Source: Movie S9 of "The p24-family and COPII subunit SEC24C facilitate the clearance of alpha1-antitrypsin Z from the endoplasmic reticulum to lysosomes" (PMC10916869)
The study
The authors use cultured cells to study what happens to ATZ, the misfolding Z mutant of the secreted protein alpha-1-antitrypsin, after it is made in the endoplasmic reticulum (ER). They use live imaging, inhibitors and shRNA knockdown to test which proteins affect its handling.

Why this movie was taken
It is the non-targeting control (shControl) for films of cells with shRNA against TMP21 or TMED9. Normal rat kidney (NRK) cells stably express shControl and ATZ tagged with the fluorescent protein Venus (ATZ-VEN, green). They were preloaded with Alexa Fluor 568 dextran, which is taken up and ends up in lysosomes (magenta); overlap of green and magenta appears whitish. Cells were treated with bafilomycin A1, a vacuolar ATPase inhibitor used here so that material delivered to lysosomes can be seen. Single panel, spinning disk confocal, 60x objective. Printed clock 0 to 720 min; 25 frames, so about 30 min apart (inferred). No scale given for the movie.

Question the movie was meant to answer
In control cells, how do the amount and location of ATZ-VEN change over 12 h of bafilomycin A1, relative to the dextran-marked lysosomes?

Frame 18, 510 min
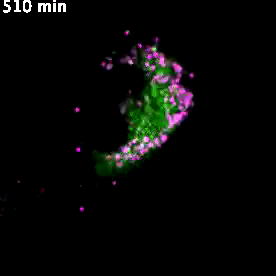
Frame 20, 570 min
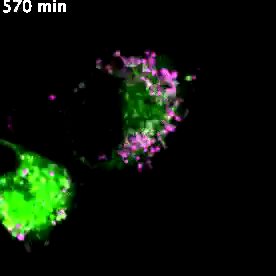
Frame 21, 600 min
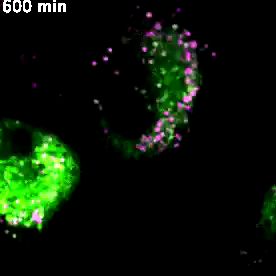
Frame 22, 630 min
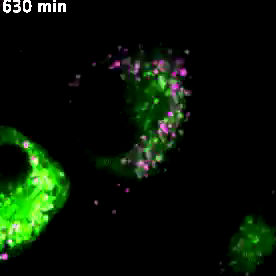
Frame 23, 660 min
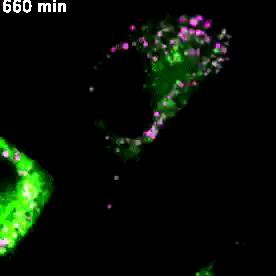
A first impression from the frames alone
The diffuse ATZ-VEN pool falls after 510 min while punctate ATZ-VEN keeps rising. The pool peaks around 510 min, drops to a lower level by about 630 min and does not recover, while lysosomes become whiter and Venus-rich puncta multiply. Under simple blocked degradation both could be expected to rise. Opposite trends suggest that delivery from the ER outpaces refilling, perhaps because long bafilomycin exposure induces ER export or ER-phagy or lowers ATZ synthesis through stress. The cell also spreads from about 600 min, so thinning or bleaching could dim the pool.

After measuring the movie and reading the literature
Control cell's hazy ATZ signal dims, cause unresolved
In the one control cell filmed, the hazy green signal beside the nucleus becomes about a quarter dimmer after nine hours while green spots stand out more, but the lysosome dye fades over the same period and the summed haze does not clearly shrink, so the film cannot show that the cell emptied its ER faster than it refilled it.

What is missing comes first: no inert ER marker, z-stack or synthesis chase accompanies this film, so cause cannot be tested. The finding rests on 1 of 1 control cell.

A cell making the misfolded protein ATZ was filmed while bafilomycin blocked lysosomal acidification. The reader proposed that the ER pool falls after 510 min as lysosomal ATZ keeps rising, because delivery outpaces refilling.

The dimming is in the pixels. Green beside the nucleus falls from 109 at 510-540 min to 81 at 720, with non-overlapping bootstrap ranges, and by 16-31% in 9 of 9 settings. Most is over by 600 min. Spots become crisper, median contrast 35 to 48, but spot number, total green at dextran spots and dextran-free spots do not rise, and the summed trend is not significant. Whitening is partly fading dextran.

Whether the pool holds less ATZ is unclear. Whole-cell background green falls 19%, the brightest 3,000 pixels are unchanged, and the low-dextran integral rises 23%, though that region enlarges as dextran fades. These measures disagree.

Dextran was preloaded and rinsed out, yet its in-plane total climbs from 182k to 445k (420-540 min) and drops to 245k by 600. Pool, spots and dextran all drop between 540 and 600; then spots gain while the pool is nearly flat. The opposition is thus mostly two phases, and changing optical sampling is the leading explanation, at about 50%. Evidence against it: frame-to-frame changes in pool and dextran agree weakly (r=0.53, p=0.10), they drop one frame apart, and focus was hardware-held. Spreading, which I first favoured, fails as a sufficient cause: the cell grows while the pool brightens and shrinks during the sharpest dimming.

Real drainage remains possible, about 30%. With TMP21 or TMED9 depleted, the pool rises in 2 of 2 cells, as expected when delivery is blocked, and this speaks against a general drug-induced loss of synthesis. But a late fall is clear in 0 of 5 other movies: S1 falls hours earlier and is flat late, S2 shows no clear fall, S5 is untestable.

The source paper shows the wider redistribution at endpoints: reticular to vesicular in Figure 1D, punctate control versus diffuse knockdowns in Figure 4F-G. It plots no pool time course. The nearest other papers opened show ATZ filling endolysosomes under bafilomycin and a pulse-chase reporter that could separate transfer from synthesis.

Verdict: a real dimming whose proposed mechanism is untested; low interest without more cells and an ER reference.

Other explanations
1. Real net drain of the ER pool into lysosomes, about 30%. For: density and whole-cell background green fall in S9; S1 loses pool as lysosomes fill, early; pools rise in 2 of 2 knockdown cells, where delivery is blocked; control endpoints are punctate in Fig 4F. Against: pool nearly flat 600-720 when spots gain most; brightest 3,000 px unchanged; summed spot gain not significant; late fall not clear in S1 or S2; one cell per condition.
2. Drug-induced extra ER export/ER-phagy or lower synthesis, about 7%. For: nothing specific. Against: 2 of 2 knockdown cells rise in the same drug, against a general synthesis shutdown. Flux, synthesis and stress are not measured.
3. Bleaching alone, about 8%. For: dextran fades. Against: nine hours of rising green, then a step; spot contrast rises; a neighbour's median green falls only 178 to 161 (570-690), though partly saturated and leaving the frame.
4. Simple spreading/thinning alone, about 5%: contradicted by the area timing above.

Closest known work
Nearest: PMC10916869 (source, opened): same reporter, drug and redistribution from haze to lysosomes at endpoints; left over is only the time course of the pool in one cell, whose meaning is undecided. PMC11169228 (opened, passages): ATZ accumulates in LAMP1 endolysosomes under bafilomycin, fixed cells; no ER-pool time course in passages read. PMC12578312 (opened, passages): ER-to-endolysosome transfer of ATZ by fusion; same limit. PMC11864615 (opened, passages): Halo-GFP-ATZ pulse-chase resolves ERLAD kinetics and notes inhibitors perturb many pathways; the right tool, different data. PMC7459426 (not opened, search result): TFEB/TFE3 induce FAM134B; a lead for rival 2 only.

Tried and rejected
My own first explanation, spreading: rejected as sufficient because area falls during the sharpest dimming and grows while the pool brightens. Low-dextran median: diluted by the rim. Opening-based haze: picks up packed lysosomes. Low-dextran integral as proof of no loss: confounded by fading dextran. Neighbour as bleaching control: saturated and leaving the frame. Green/dextran ratio for Venus-rich spots: confounded by dextran. S5: saturation, division. Display scaling and video compression are unknown, so values are relative; label 'artefact' means the most likely class, not a proven cause.

